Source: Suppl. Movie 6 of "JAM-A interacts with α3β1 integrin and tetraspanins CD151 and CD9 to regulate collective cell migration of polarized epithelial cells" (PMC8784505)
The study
The authors deplete the cell-cell adhesion receptor JAM-A in MDCKII canine kidney epithelial cells, film them moving alone or as a sheet, and test what JAM-A does in migration.

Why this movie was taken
It is the knockdown half of a pair with a control movie (Movie 5). Doxycycline induces JAM-A shRNA. Cells carrying LifeAct-mCherry (red) or LifeAct-EGFP (green), both F-actin labels, were mixed 1:5 and grown to confluency on collagen-I; an insert was removed to start sheet migration, and filming began 6 h later. Left: confocal video, red-green overlap in yellow, used to read out cryptic lamellipodia (protrusions extending beneath the neighbouring cell in front). Right: computed change map, white for area gained, black for area lost. Z-stacks every 3 min for about 10 h; printed clock 0:00 to about 9:48 h. Scale bar 10 µm.

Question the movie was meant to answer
How do the overlaps between labelled cells and their neighbours grow and shrink over time in a migrating sheet with JAM-A depleted?

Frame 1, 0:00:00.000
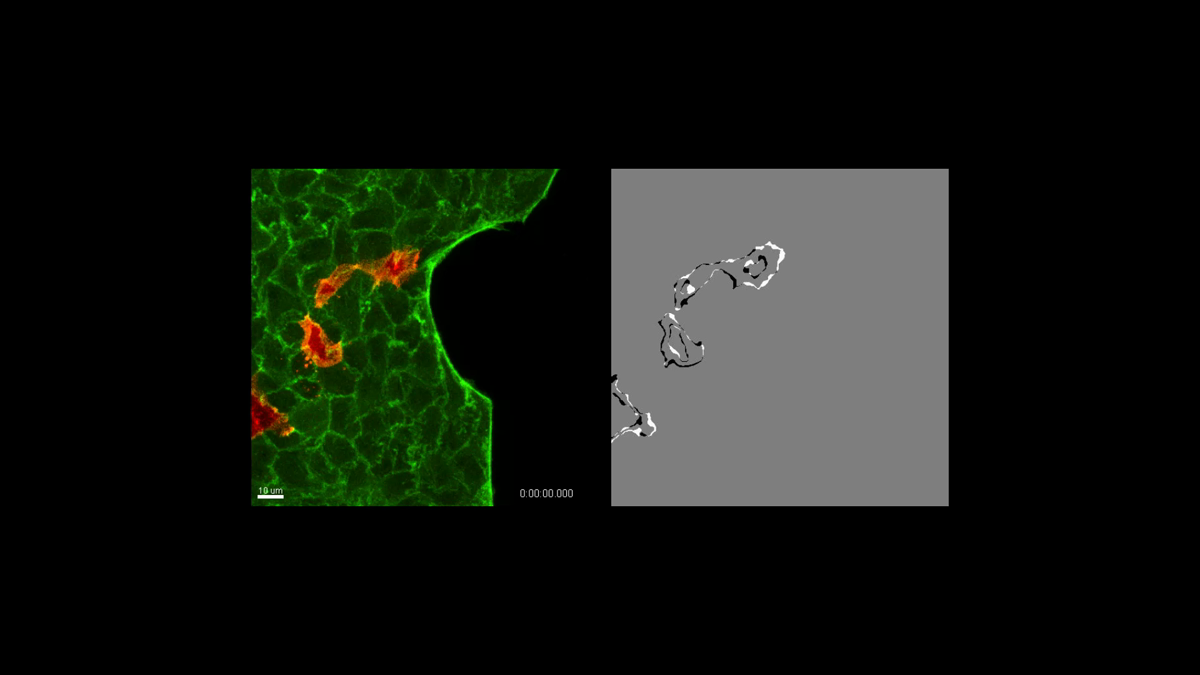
This is a confluent MDCKII sheet moving into open space, with JAM-A, a homophilic adhesion receptor of epithelial junctions, depleted by shRNA. In migrating epithelia generally, cells stay coupled through cortical actin and junctions while followers crawl too, pushing Rac- and Arp2/3-driven cryptic lamellipodia over the collagen beneath the cell ahead. LifeAct reports F-actin, and the sparse LifeAct-mCherry cells make these otherwise hidden protrusions visible where their signal overlaps that of LifeAct-EGFP neighbours. The experiment asks how such overlaps grow and shrink without JAM-A; only the control movie can show what its loss changes.

Six hours after insert removal, the sheet is still cohesive, its cells outlined by cortical F-actin. A thick, smooth F-actin cable spans several cells along the concave free edge, probably a contractile actomyosin bundle under tension, with no broad leader lamellipodium there. The mCherry cells lie behind this margin. The one nearest it has a spiky, filament-rich fringe overlapping its neighbours, consistent with basal protrusion, although overlap alone does not prove which cell is underneath. The change map shows that cell's overlap gaining mainly toward the free edge and losing partly behind, whereas the compact cell deeper in the sheet loses along much of its rim. Protrusion is therefore active, but uneven between cells.

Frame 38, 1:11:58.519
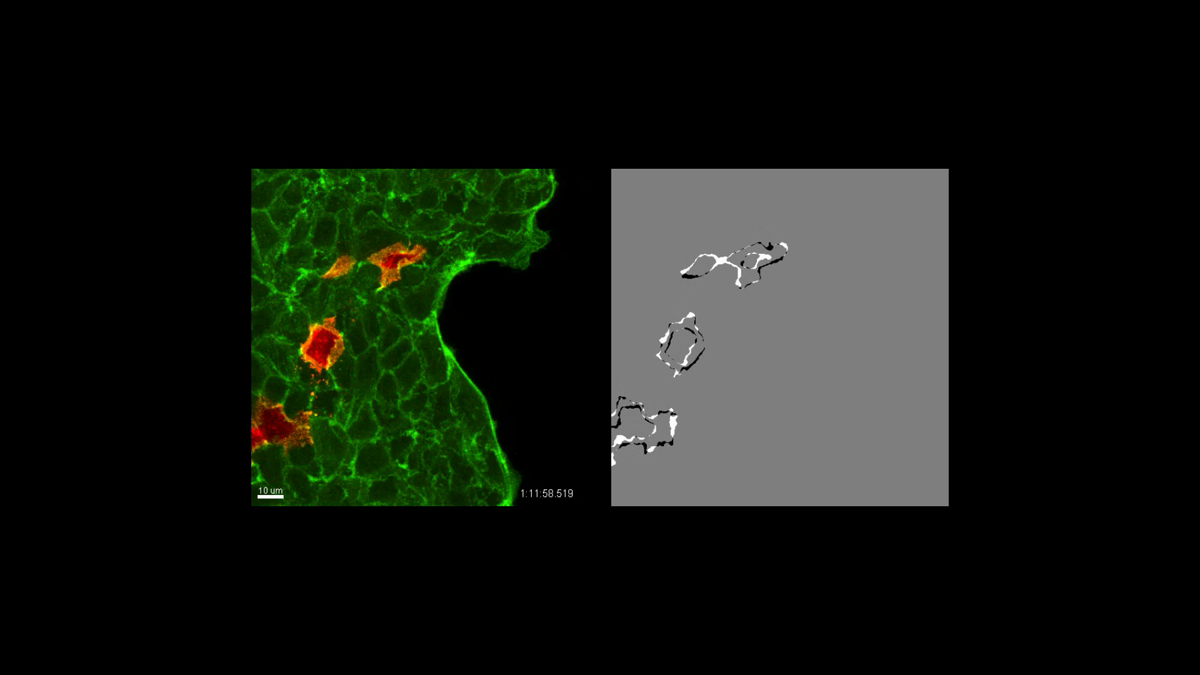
The sheet advances unevenly, while the protrusions of its mCherry cells keep changing direction. Below the concave bay, cells carry their F-actin cable forward by roughly 10 µm, while the cable at the bay's deepest point hardly moves. Above the bay, the cable-lined edge gives way from about half an hour to ruffled, lamellipodium-like lobes, so Arp2/3-driven protrusion probably takes over there while tension still restrains the bay.

The mCherry cell nearest the margin first holds a broad, spiky front, then extends to one side, narrows, and by an hour has several thin arms pointing in different directions. Its body makes little net progress, suggesting that competing protrusions replace one stable front. The deeper compact cell becomes more polygonal, while the cell farthest back spreads forward among its neighbours.

Gains and losses swap sides on the change maps, so the first map's forward gain and rim loss were momentary, not lasting polarity. Whether this instability reflects JAM-A loss needs the control.

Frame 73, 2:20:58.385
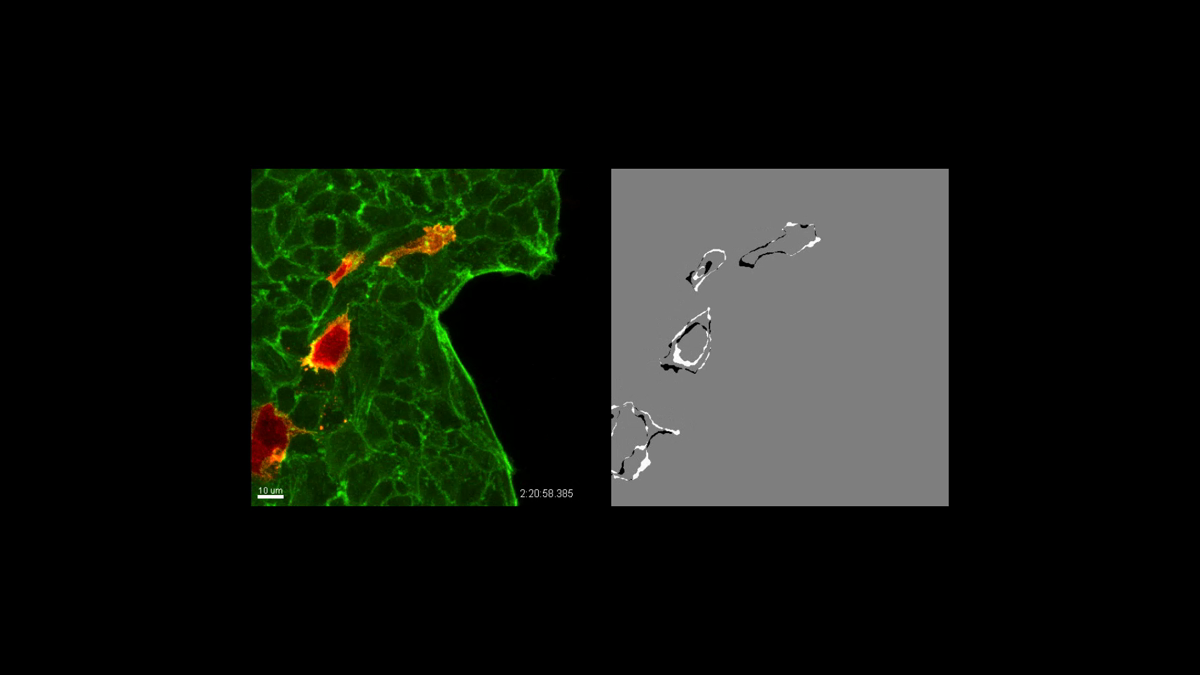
The mCherry cell nearest the margin resolves its competing arms into one front-rear axis. Its side arm withdraws, a broad, spiky front advances roughly 10 µm toward the ruffling lobe above the bay, and the rear thins into a tail that retracts late. Rac-driven protrusion and rear contractility have probably separated to opposite ends. Its overlap-free core also shrinks and is gone by 2:09, so neighbours now appear to lie over or under its whole footprint, although a low or out-of-plane body could look similar.

Overlap follows no shared course. The deeper compact cell first spreads rearward, then tapers forward from about 1:57 as its rear retracts, leaving a narrower rim around a larger core. The farthest-back cell narrows its broad forward protrusion into a thin process, and gains area along another side.

At the bay, the upper flank swings inward and the curve becomes a notch. Its tip barely advances, and F-actin bundles there extend into the sheet, probably transmitting tension to cells behind.

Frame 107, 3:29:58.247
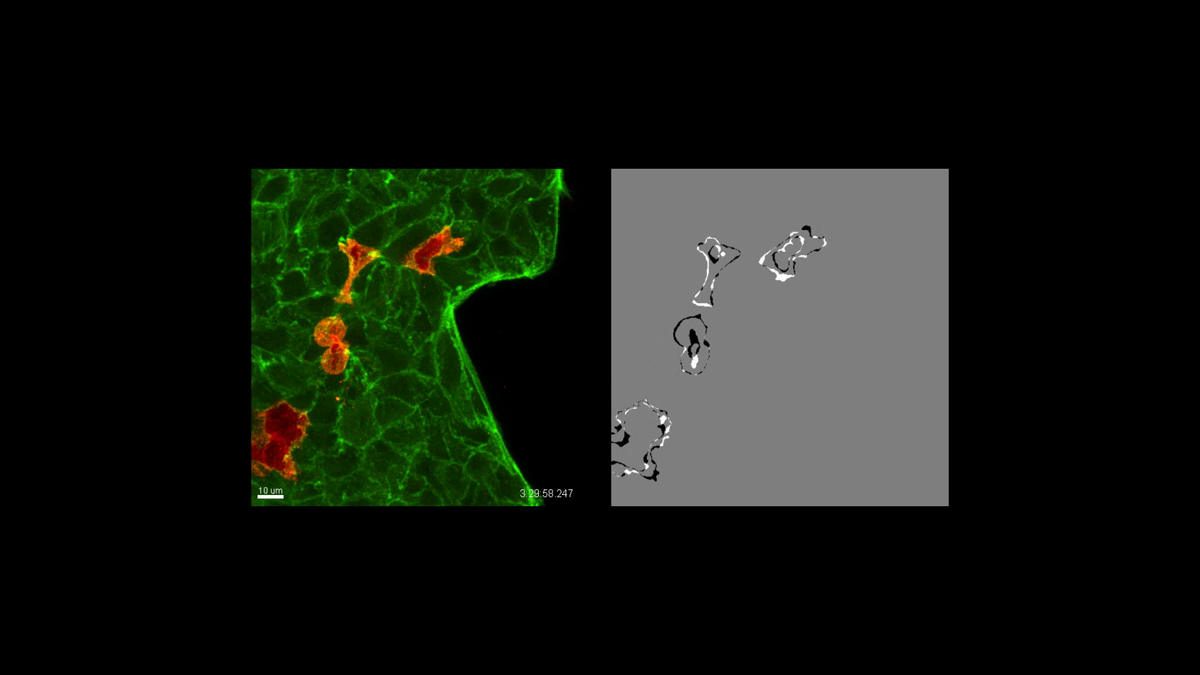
The deeper compact cell appears to enter mitosis and divide while the sheet keeps moving. It pulls in its edges from 2:33, is a sphere by 2:42 and is pinched into rounded lobes by 2:54, probably by an actomyosin cleavage ring. Up to four lobes at 3:06 resolve to two rounded bodies by 3:30, so the extra lobes may be blebs or still-attached basal parts. Abnormal division or apoptosis is less likely but not excluded. Its overlap-free core vanishes on rounding, so that overlap probably reflects a cell bulging above or below its neighbours, not cryptic lamellipodia.

The mCherry cell nearest the margin withdraws its tail, regains its core and splits its front into prongs, so its single axis was temporary. The small cell behind it stretches a foot toward the dividing cell.

At the bay, the notch now advances about 6 µm. The ruffling lobe becomes smooth and cable-lined again, suggesting that contractility has reclaimed this edge.

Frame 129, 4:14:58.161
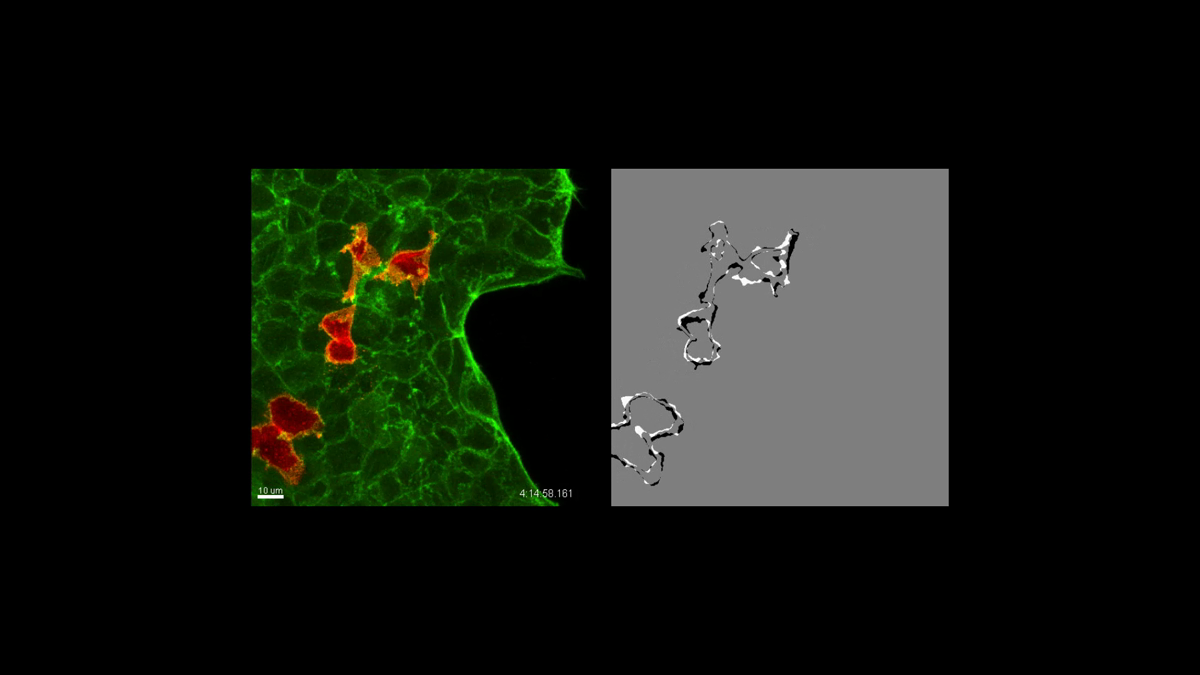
The division is confirmed as productive: both daughters respread rather than fragment, making apoptosis unlikely. Their overlap-free cores return from 3:39 and fill most of each cell by 4:15, supporting the idea that the earlier full overlap came from mitotic rounding. The daughter nearer the small cell extends toward its foot, and they meet at about 4:00. The foot then slims.

The mCherry cell nearest the margin turns back into the sheet. Its prongs collapse to one thin arm while it spreads rearward and sideways, its body shifts back roughly 10 µm, and it reaches the small cell. F-actin brightens in the neighbours between them, probably at contracting junctions.

A cleft now shows that the farthest-back "cell" is at least two cells.

At the edge, the notch rounds into a smooth bay and advances about 5 µm. The lobe's corner extends a spiky point about 14 µm, so protrusion has resumed locally where the cable flanks meet, perhaps as an emerging leader.

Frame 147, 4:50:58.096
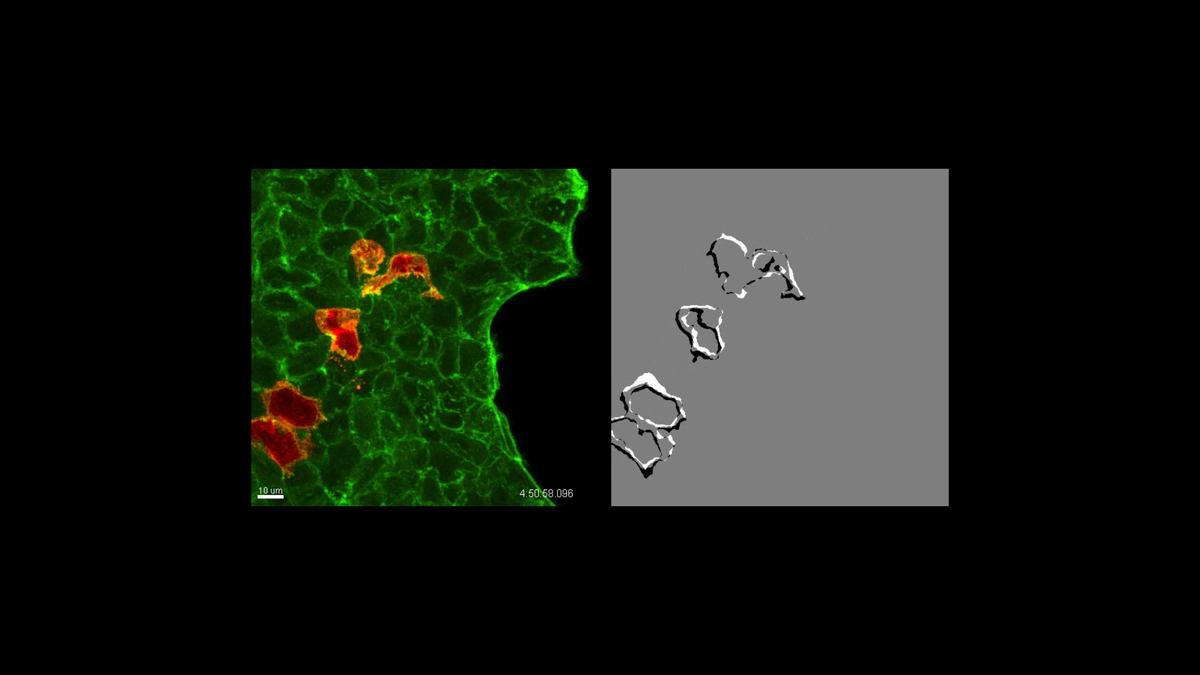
The mCherry cell nearest the margin becomes two-ended. Its arm toward the lobe withdraws by 4:33, while one foot spreads rearward below the small cell and another reaches toward the bay, leaving the body an arch between them. Competing Rac-driven protrusions probably pull on separate footholds, so neither end wins.

The small cell loses its foot by about 4:33, ending contact with the daughter, and rounds up. Its core vanishes by 4:45, giving bright, patchy overlap throughout. Mitotic entry or squeezing out of plane could explain this better than cryptic lamellipodia. In the daughter nearest it, overlap grows from 4:33 as a smooth, EGFP-positive disc about 10 µm across, inside the cell's existing outline. The daughters' footprint grows by less than 10%, so a rounded EGFP neighbour has probably slid over or under this daughter rather than the daughter spreading basally. mCherry specks below the other daughter may be shed membrane.

At the edge, the bay's deepest part advances roughly 10 µm and becomes shallower. Below it, the cable is interrupted between two edge cells at 4:33, with small ruffles at both ends, and meets again at a bright F-actin focus by 4:51, so protrusion breaks out where the cable opens. The lobe's corner point blunts, so the suggested leader did not persist.

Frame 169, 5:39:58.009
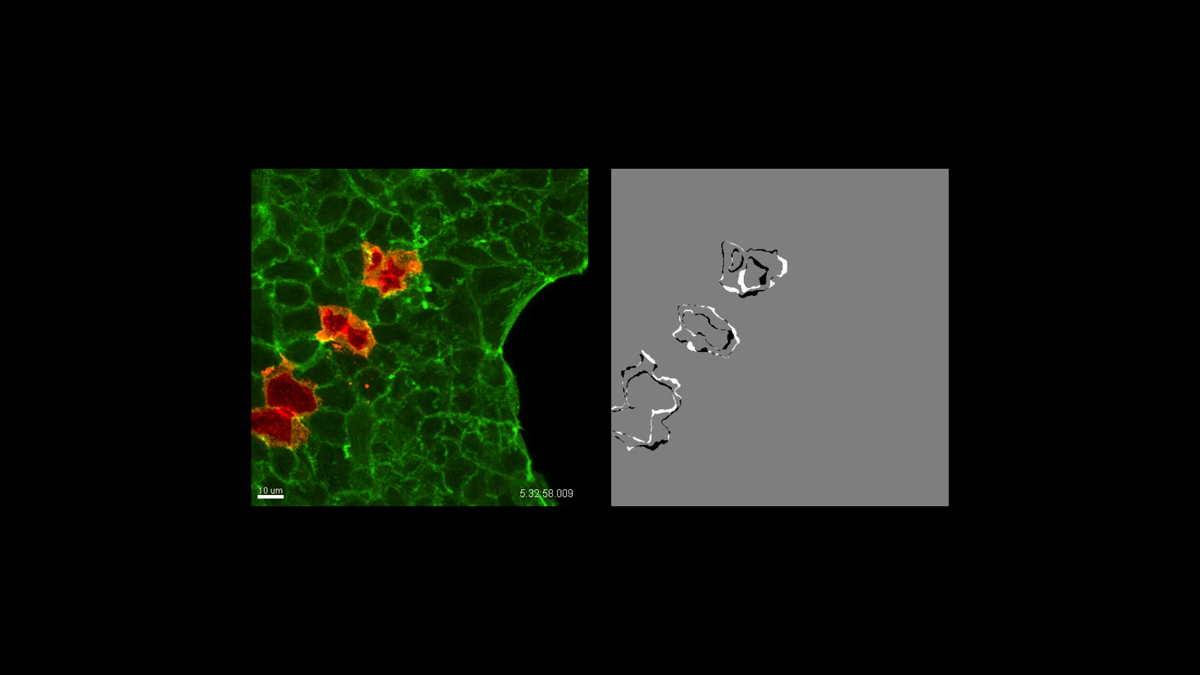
The mCherry cell nearest the margin ends its tug between two footholds. The bay-directed foot thins to a thread from about 5:03 and is gone by 5:24. The core extends into the other foot, so less of it overlaps neighbours, then that foot withdraws as the cell spreads a broad overlap forward by 5:33. Released adhesion probably lets protrusive activity shift to this front. Rounded F-actin bodies appear beside it, perhaps blebs of a neighbour.

The small cell regains its core from 5:03 and turns angular without dividing. This argues against the mitotic entry I suggested and favours transient squeezing by its neighbours, now pressed against it. The daughters stay attached. The overlap disc slides off the upper daughter's body to her flank and narrows while her core refills, so the neighbour that probably lay over or under her has largely moved aside. The farthest-back pair repeatedly extends and withdraws a small point, roughly parallel to the free edge.

At the edge, both flanks advance about 9 µm but the cable-anchored deepest point only about 2 µm, sharpening the bay into a notch again, probably under local tension.

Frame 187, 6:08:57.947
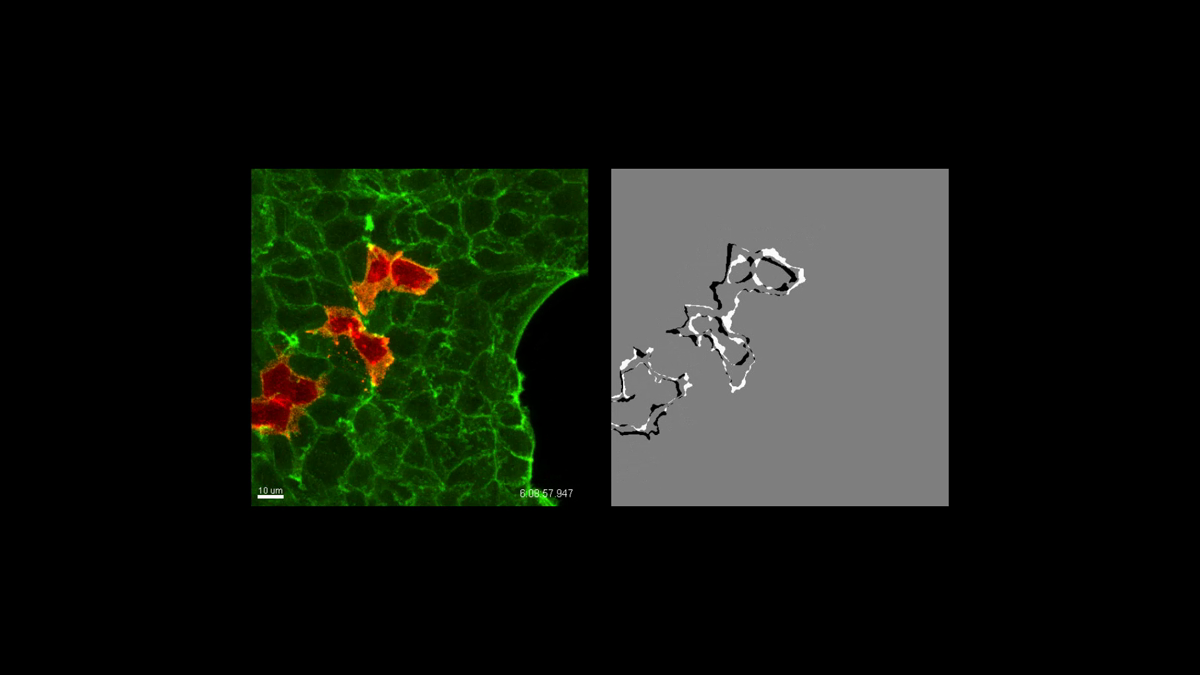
The mCherry cells now separate body from protrusion, and three send feet among their neighbours in different directions. From about 5:39 the small cell extends a flat foot of roughly 10 µm toward the daughters. The foot lacks overlap-free core while the body keeps its own, making it one of the better candidates here for a cryptic lamellipodium. The daughters stay joined but draw out in opposite directions: one sends a pointed process rearward, the other a foot of about 12 µm parallel to the edge from 5:51. Their shared waist narrows, probably as opposed traction loads the contact.

The mCherry cell nearest the margin instead fills its forward overlap with core by 5:57, suggesting its body follows the protrusion. The farthest-back pair's small process swells at its tip, thins to a neck and is largely lost by 6:09, where neighbours' F-actin gathers, perhaps contracting around it.

At the edge, the notch rounds again as its deepest part advances about 6 µm, consistent with intermittent release of local tension.

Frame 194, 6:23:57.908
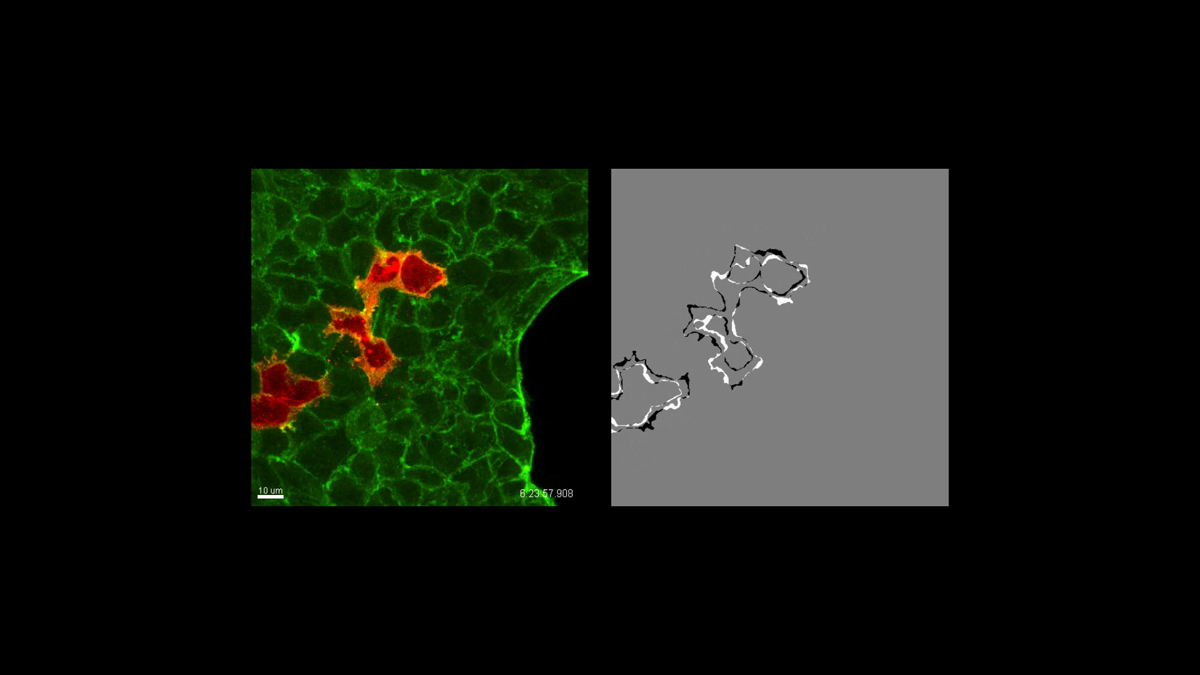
The small cell's foot, the cryptic-lamellipodium candidate, reaches the nearer daughter at about 6:12 and stays in contact, linking the labelled cells into a chain. The foot then slims, still without overlap-free core, while a short side bulge grows near the cell body. From 6:18 the EGFP neighbour beside the foot assembles parallel F-actin bundles along it, probably stress fibres responding to local traction; they could equally be that neighbour's own pulling.

The daughters ease their opposed stretch. One retracts its pointed rearward process by 6:18, and the other shortens its foot into a broader, spiky fringe, yet their narrow waist holds, so opposite protrusions did not separate them.

The mCherry cell nearest the margin creeps about 4 µm forward with its core filling most of it, supporting the idea that body follows protrusion. An EGFP cell beyond the daughters becomes rounder with diffuse LifeAct, perhaps entering mitosis. The bay's deepest part advances only about 2 µm, and its bright F-actin foci fade.

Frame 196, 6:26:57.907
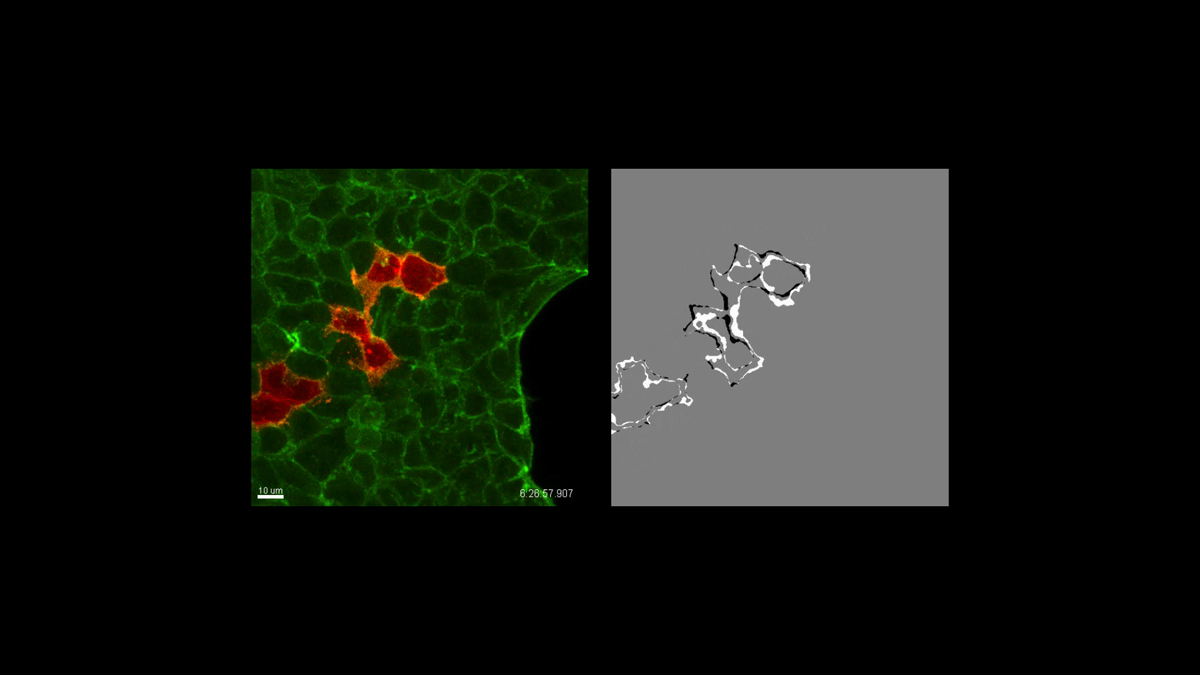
The EGFP cell beyond the mCherry daughters divides, confirming the mitotic entry I suggested. Within three minutes, its single round body, about 16 µm across with diffuse LifeAct, becomes two rounded lobes of about 12 µm pressed together, so an actomyosin ring has probably pinched it between anaphase and early cytokinesis. The lobes line up roughly parallel to the free edge, and neighbours stay packed around them, so the sheet accommodates this division without opening a gap.

The mCherry chain holds: the small cell's foot still touches the nearer daughter and still lacks an overlap-free core, so the cryptic-lamellipodium candidate persists. The wedge of overlap that already indented the small cell's core now ends in a small EGFP-rich spot within it, possibly the tip of a neighbour's protrusion crossing above or below. The lower daughter keeps its spiky fringe, and the waist remains intact.

The bay edge does not visibly advance. LifeAct-EGFP dims across the whole field, so weaker cable and bundle signal is not evidence that tension relaxed.

